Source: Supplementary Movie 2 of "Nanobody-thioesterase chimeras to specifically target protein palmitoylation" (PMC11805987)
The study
The authors fuse nanobodies to thioesterases, enzymes that remove the fatty acid palmitate from protein cysteines, and test them on chosen target proteins in cultured cells. One fusion, APT2-LAMA-G97, carries a GFP-binding nanobody designed to let go of GFP when the drug trimethoprim (TMP) is present.

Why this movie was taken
It is one of three live recordings of TMP withdrawal. HEK293T cells were co-transfected with eGFP-Spry2 (Sprouty-2, a protein that can carry palmitate) and APT2-LAMA-G97, and kept in 10 µM TMP overnight. The TMP medium was then replaced with TMP-free medium and recording began immediately. Single panel, x20 objective, 37 °C. Yellow is taken to be eGFP-Spry2 and magenta the far-red nuclear dye NucRed Live 647; the colours are inferred from the methods. Cells without yellow signal are probably untransfected. The printed clock gives minutes since TMP withdrawal, 00:00 to 77:00, about one frame per minute. Scale bar 10 µm. eGFP brightness need not reflect protein amount alone, and some areas are saturated.

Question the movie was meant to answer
Does the eGFP-Spry2 signal in the cells change after TMP is withdrawn, and if so how and when?

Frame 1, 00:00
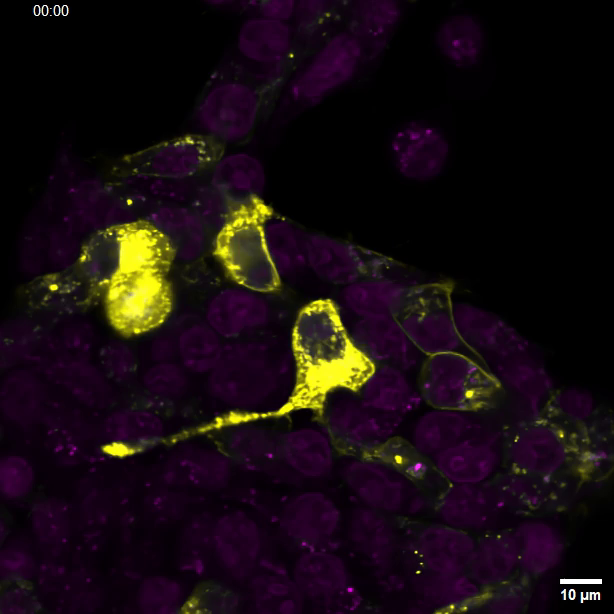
These HEK293T cells carry a switch for removing palmitate from one chosen protein. Sprouty-2 restrains growth-factor receptor signalling through Ras–ERK. In other work, DHHC acyltransferases attach palmitate to its cysteine-rich region, which targets it to the plasma membrane and slows its degradation (PMC7657471); thioesterases such as APT2 remove it. Here APT2 is fused to a nanobody that should release GFP while TMP is bound. As TMP washes out, the nanobody should regain its grip on eGFP-Spry2 and bring APT2 to its cysteines. Two readouts could then mix: lost palmitate could shift the protein off membranes or lower its level, while binding of this type of nanobody itself brightens EGFP (PMC7753935). The fusion is unlabelled, so its presence in any one cell is assumed.

At withdrawal, eGFP-Spry2 is largely membrane-associated, as expected if the switch is off. Two neighbouring moderate expressers outline their plasma membrane thinly and hold scattered internal puncta with one bright spot, probably Golgi or endosomes. The strong expressers, a touching pair, a solitary cell and one with a long process, have granular cytoplasm. Two have comparatively dark nuclei with a faint haze. One of the pair holds condensed, clumped chromatin and is probably already in mitosis. NucRed-marked neighbours without eGFP are probably untransfected.

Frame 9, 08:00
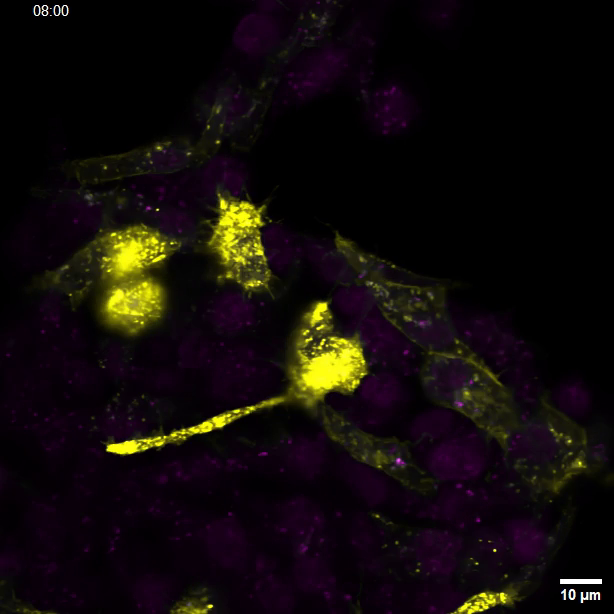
Sprouty-2 remains abundant and largely membrane-associated, with no convincing loss in these first eight minutes. The strong expressers stay packed with eGFP-Spry2, and the long process is still loaded to its tip. Their nuclei seem to fill with puncta and the moderate expressers' crisp rims give way to patchy sheets, but NucRed nuclei also blur and dim in untransfected neighbours, so the focal plane has probably slid toward the cells' undersides. The change is therefore poor evidence for depalmitoylation or nuclear entry.

This lower view shows eGFP-Spry2 on fine, filopodium-like or retraction fibres around one strong expresser, and on discrete puncta, probably endosomes or other vesicles near the basal membrane. The bright internal spot in one moderate expresser has vanished, perhaps by leaving focus.

A lag would be reasonable: TMP must leave the cells, the nanobody must recapture GFP, and APT2 must remove palmitate faster than DHHC enzymes restore it. Any degradation would follow later.

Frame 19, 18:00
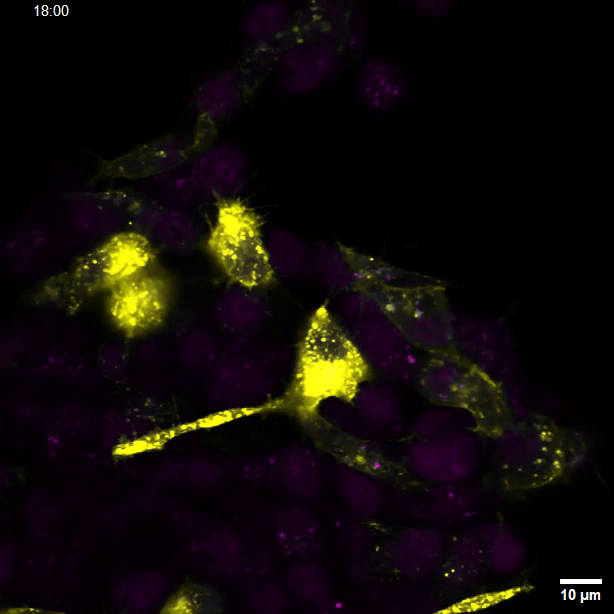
Sprouty-2 still occupies membranes 18 minutes after withdrawal, and no change yet separates APT2's action from the depth of the optical section. NucRed nuclei throughout the field are dimmest at about 13–16 minutes and only begin to recover by 18, so the section has been passing near the cells' undersides. That is enough to explain why moderate expressers lose crisp outlines: a basal cut shows their membrane face-on, as a patchy sheet. eGFP-Spry2 still marks fine surface fibres and loads the long process to its tip.

In the solitary and process-bearing strong expressers, crowded puncta resolve into fewer, rounder bodies over a smoother haze that is clearest over the presumed nuclear region. Vesicles could be fusing or gathering, or out-of-focus cytoplasm could supply the haze as the section starts to rise. The moderate expresser at the outer end of the chain now shows distinct vesicle-like puncta, and another on the narrow arm of the colony has drawn in its outer end, probably by ordinary motility. No general loss of protein is evident. A lag is reasonable while TMP leaves the cells and the nanobody recaptures GFP.

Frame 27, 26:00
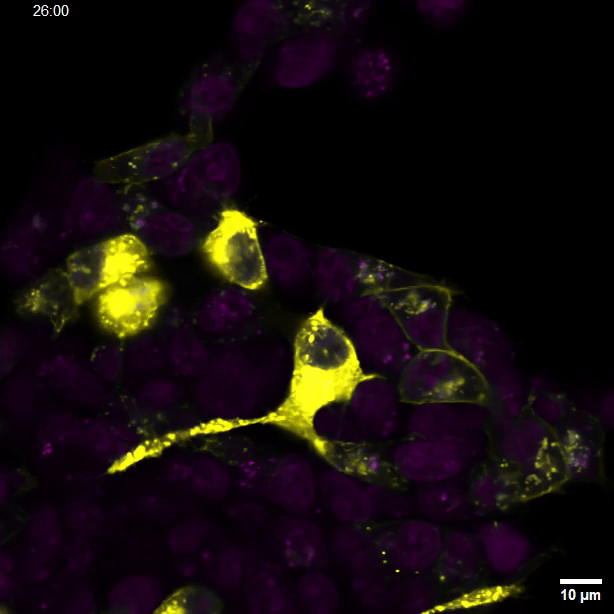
Sprouty-2 is becoming brighter and smoother in the solitary strong expresser, the first sign of a possible response. Its granular cytoplasm merges into an even, intense mass between 18 and 26 minutes, and the saturated share of its section reaches about a fifth, against 4% at withdrawal. The process-bearing cell smooths more gradually. Nanobody recapture could contribute: the authors' caption says binding brightens this eGFP enough to saturate, and in other work an anti-GFP nanobody raised EGFP emission about 1.5-fold in solution and 2.5-fold on model membranes (PMC7753935). Smoothing could mean protein leaving vesicles for the cytosol. NucRed nuclei are sharpening too, so a section climbing back to mid-cell explains part of this.

That climb accounts for other changes. Puncta over the nuclei give way to comparatively dark, well-bounded nuclei, and one cell's fine surface fibres largely drop out of view. Moderate expressers again show thin, continuous plasma-membrane outlines, including where two cells touch, so much of their eGFP-Spry2 remains on membranes. That does not exclude lost palmitate: Sprouty-2's cysteine-rich region is also reported to bind PIP2 and caveolin-1 (PMC7657471). No general loss of protein is evident, and the long process stays loaded.

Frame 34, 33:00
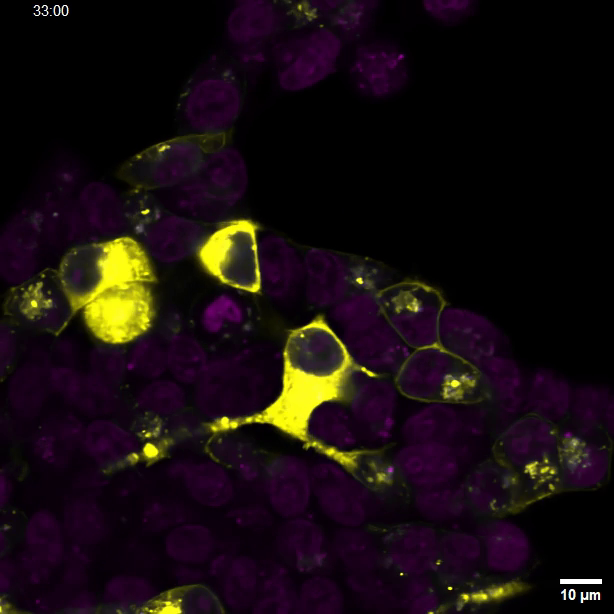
Sprouty-2's internal pool gathers beside the nucleus in several moderate expressers. In the two touching cells, scattered puncta become compact clusters and the bright-vesicle signal is now roughly 1.7 times its value at withdrawal, while their plasma-membrane outlines are about as bright as then. Rims and nuclei are sharp at both times, so focus alone is an unlikely explanation. The moderate expresser beside the strong pair gains a similar cluster. Endosomes or Golgi elements near the centrosome would look like this. In other palmitoylation cycles, depalmitoylated protein is recaptured on perinuclear membranes, so delivery by APT2 is possible; ordinary vesicle traffic is another explanation.

Strong expressers continue to smooth and brighten, and puncta over their nuclei clear. Unchanged rims in the moderate cells do not show the uniform brightening expected if nanobody simply bound all the eGFP, unless some protein is leaving those rims at the same time.

The long process breaks into beads separated by dim stretches, with one swelling near its far end. A second process elsewhere dims similarly, so both are probably dropping below focus. From about 28 minutes, a rounded cell beside the solitary strong expresser shows condensed, C-shaped chromatin, probably mitotic.

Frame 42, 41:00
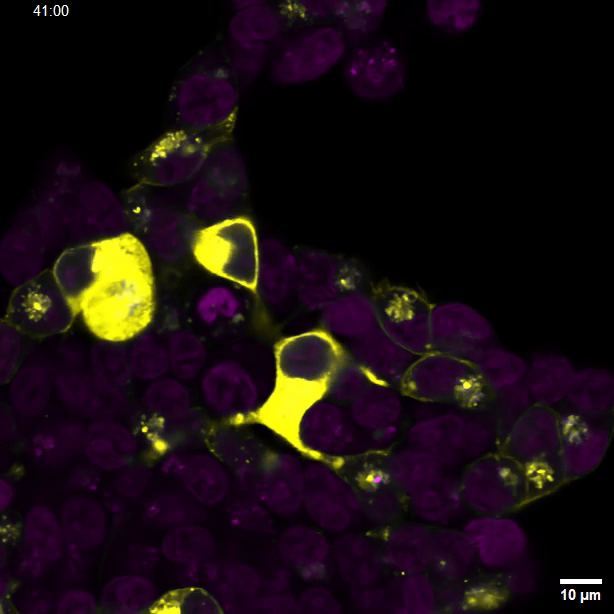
Sprouty-2's redistribution has become pronounced. In the two touching moderate expressers, the perinuclear pool forms rounded rosettes of vesicles around brighter centres, with about twice the bright-vesicle signal seen at withdrawal, while plasma-membrane outlines keep almost their starting brightness. Cells beside the strong pair and on the outer edge hold similar rosettes, and one on the narrow arm gathers a large cluster where scattered spots lay before. Golgi or recycling endosomes near the centrosome would fit, perhaps receiving recycled or depalmitoylated protein.

All strong expressers are now smoother and more saturated than at withdrawal, though NucRed brightness across the field is close to its starting level. That makes a real change in eGFP-Spry2 more likely. Nanobody-brightened eGFP and release from vesicles into the cytosol are both plausible, as are accumulation and thicker, rounder cells. Nuclear haze does not rise in the two strong expressers with clear nuclei. This leaves the question open, because an eGFP-Spry2–APT2 complex may be too large to cross nuclear pores readily.

The long process's outer stretch fades while its swelling stays nearly in place, favouring loss of focus over retraction. An untransfected neighbour's nucleus comes into sharp view beside the process-bearing cell.

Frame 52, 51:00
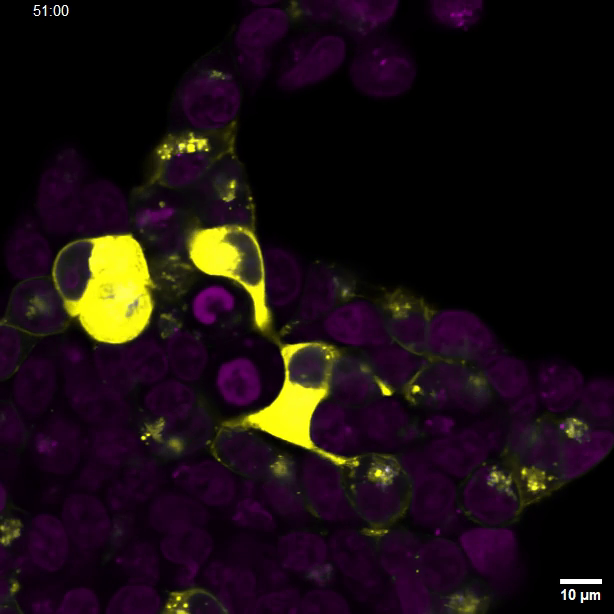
The strong expressers share a steady rise in eGFP-Spry2 brightness: saturated area in the field grows by roughly 40% between 41 and 51 minutes while NucRed brightness hardly changes. Focus drift alone is therefore a poor explanation. Nanobody binding, which brightens EGFP, is a good candidate, with protein accumulation and cell rounding as alternatives. Brighter signal need not mean more Sprouty-2, and it could mask a loss.

Moderate expressers diverge. The one beside the strong pair gradually loses its rosette while its plasma-membrane outline persists, and the two touching cells lose rosettes and crisp rims. Meanwhile the cell at the end of the process-bearing expresser's other extension gains a complete rim around a bright cluster. Vesicles on the narrow arm brighten. A section still climbing through cells of different heights would produce these opposite changes.

An untransfected neighbour is probably entering mitosis: its NucRed nucleus becomes rounder and brighter as the cell rounds up against the process-bearing expresser, whose flank turns concave. The rounded cell nearby keeps its C-shaped chromatin, resembling a prometaphase ring, and the solitary expresser's tail curves around it. That tail sharpens out of an earlier haze, so it is probably an existing process entering focus, though extension is possible.

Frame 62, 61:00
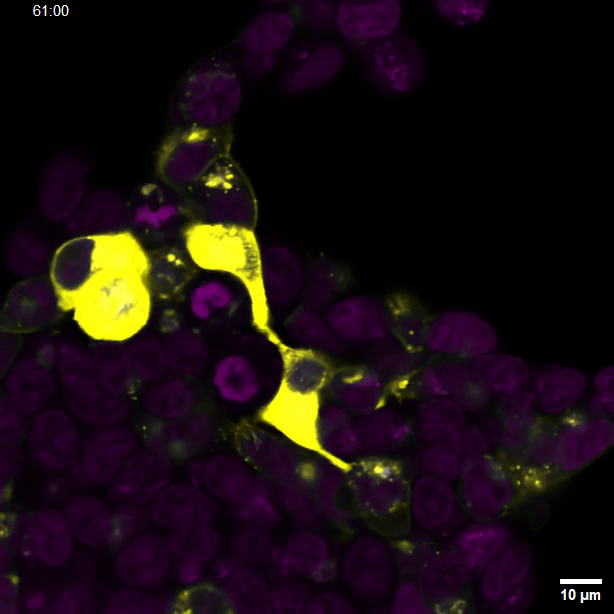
Strong expressers remain bright and smooth, but their brightening is slowing: saturated area in the field gains only about a tenth between 51 and 61 minutes. That suits a binding process approaching completion, or a display limit being reached.

Moderate expressers still change in opposite directions. One narrow-arm cell gains a perinuclear vesicle cluster and a continuous plasma-membrane rim, while several outer-edge cells lose theirs. The section is probably still climbing: cytoplasm closes over the solitary expresser's nucleus as the cut nears its roof, while low edge cells fall out of focus. Fine fibres on the elongated cell below the process-bearing expresser may therefore be surface protrusions. The rounded cell at the extension's end pushes out a large bleb containing faint, even eGFP, which suggests a small soluble pool.

Mitosis also advances. The untransfected rounded cell clears a dark centre within its chromatin, forming a ring, as expected of prometaphase chromosomes around a spindle. Its neighbour keeps C-shaped chromatin, and a third cell's bar sharpens, probably a metaphase plate seen edge-on. One of the strong pair still holds clumped chromosomes, as at withdrawal. The solitary expresser's tail now meets the process-bearing cell through a thin strand, visible from about 55 minutes.

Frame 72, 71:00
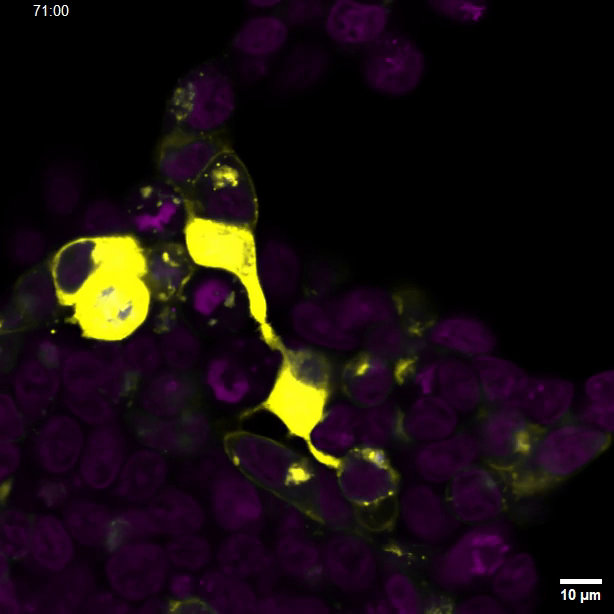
Sprouty-2's brightening in strong expressers has nearly levelled off, and moderate expressers still keep protein on membranes 71 minutes after withdrawal. The elongated cell below the process-bearing expresser trades surface fibres and a blurred spot for an almost continuous plasma-membrane rim and a bright perinuclear cluster; the cell at the extension's end also gains a fuller rim and keeps a bleb. These gains argue against general depletion, though the section is probably still climbing and may simply cut these cells better. A middle cell of the narrow arm dims while the one beyond it reveals clustered vesicles. The process-bearing cell's nuclear region becomes hazy, which the roof of the cell passing through focus would explain without any nuclear entry.

Mitotic cells make no visible anaphase separation. The ring opens toward one side, and the neighbouring C-shaped chromatin becomes a compact mass, through chromosome movement, spindle tilt or the changing section. Small eGFP-Spry2-positive bodies emerge beside that mass, so this rounded cell may be a weak expresser. Chromosomes remain condensed in one of the strong pair too. The process-bearing expresser's body reshapes, while its strand to the solitary cell's tail persists but narrows.

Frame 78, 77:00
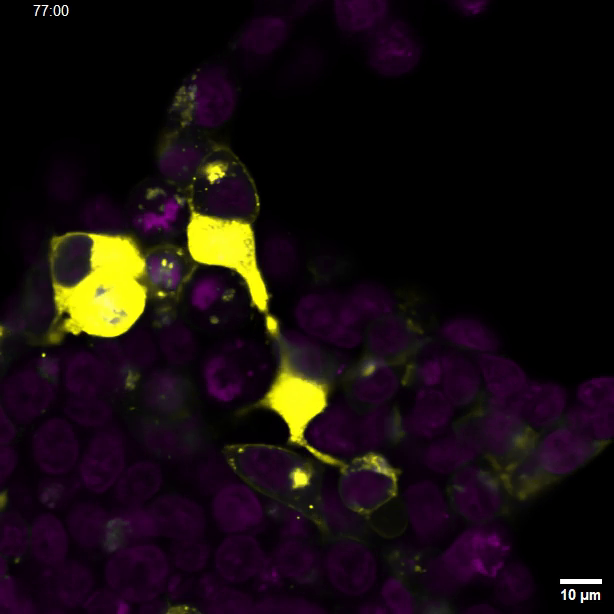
Strong expressers end brighter and smoother than they began, and moderate expressers still hold eGFP-Spry2 on membranes at 77 minutes. The elongated cell keeps its bright perinuclear cluster and much of its rim, and the cell beside the solitary strong expresser keeps both. No shared loss of protein appears. That does not exclude depalmitoylation: in other work, degradation of palmitoylation-deficient Sprouty-2 was followed over hours (PMC7657471), and thioesterases including APT2 failed to release another palmitoylated protein, NMNAT2, from membranes (PMC4239634). Brightening by the nanobody could also hide a modest loss. Several outer-edge clusters have fallen out of focus.

The solitary expresser's tail gathers into a bead behind a narrow neck, and its strand to the process-bearing cell becomes very faint. That cell's nuclear end blurs at the same moment and its sharp area shrinks, so the section is probably leaving both; thinning under tension remains possible. Blebs or short protrusions appear on one of the strong pair.

The chromatin ring stays open and its neighbour's mass stays compact. The mitotic cell of the strong pair has shown condensed chromatin at both ends of the recording without visible anaphase. Beside it, a small cell's nucleus turns bright and dense, perhaps entering mitosis.

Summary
Palmitate added by DHHC enzymes helps hold Sprouty-2 on membranes. As TMP washes out, the nanobody should recapture eGFP-Spry2 and deliver APT2 to remove that palmitate. At 00:00, eGFP-Spry2 marks plasma-membrane rims and scattered puncta, and strong expressers have granular cytoplasm. Until about 18:00 the optical section passes near the cell base, so rims fade and surface fibres show. From about 22:00–26:00, strong expressers become smoother and brighter around dark nuclei; their saturation climbs to nearly 60:00 and then levels off. By 33:00–41:00, moderate expressers gather scattered puncta into perinuclear rosettes, with about twice the bright-vesicle signal in two of them and little change in rim brightness. Later, these cells diverge as the section climbs past some of them. Dark nuclei say little about a cytosolic pool, because an eGFP-Spry2–APT2 complex, probably over 100 kDa, would cross nuclear pores poorly. Several cells hold condensed chromatin without visible anaphase.

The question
Yes, the signal changes, but its cause is not isolated here. Saturated eGFP-Spry2 area grows about 2.5-fold by 61:00, including while NucRed brightness is steady from 41:00 to 51:00, and granular signal becomes smooth from about 22:00. The other two withdrawal recordings show the same order: granular signal first, then brighter, smooth cytoplasm around dark nuclei. The authors' caption attributes the rise in brightness to nanobody binding, which independently raises EGFP emission about 1.5- to 2.5-fold (PMC7753935), so brightness is not a measure of Sprouty-2 amount. Smoothing and perinuclear gathering fit redistribution by APT2, but rims persist and no shared loss appears. Focus drift, saturation, rounding and the lack of a TMP-maintained or catalytically dead control prevent a firm conclusion about palmitate.

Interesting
First, rosettes form around brighter centres while rims stay nearly constant to 41:00. They could be Golgi or recycling endosomes receiving depalmitoylated protein. I am confident of the gathering in these cells, but not of its identity or cause. Z-stacks with GM130, Rab11 and pericentrin markers, with and without TMP and with catalytically dead APT2, would test this.

Second, nanobody binding and palmitate loss may pull the signal in opposite directions: binding brightens eGFP, whereas loss from rims dims them. Unchanged rims could hide both, or neither. A lifetime readout or a second, nanobody-insensitive tag on Sprouty-2 would separate binding from protein amount.

Third, one of the strong pair holds condensed chromatin at both 00:00 and 77:00, and an untransfected neighbour's chromatin stays ring-like from about 55:00. Mitotic delay is likely in the first. Dye or light stress could cause it: another far-red DNA dye disrupts chromosome segregation in a light-dependent way (PMC10509460). Dye-free, low-light imaging with H2B and tubulin would help.

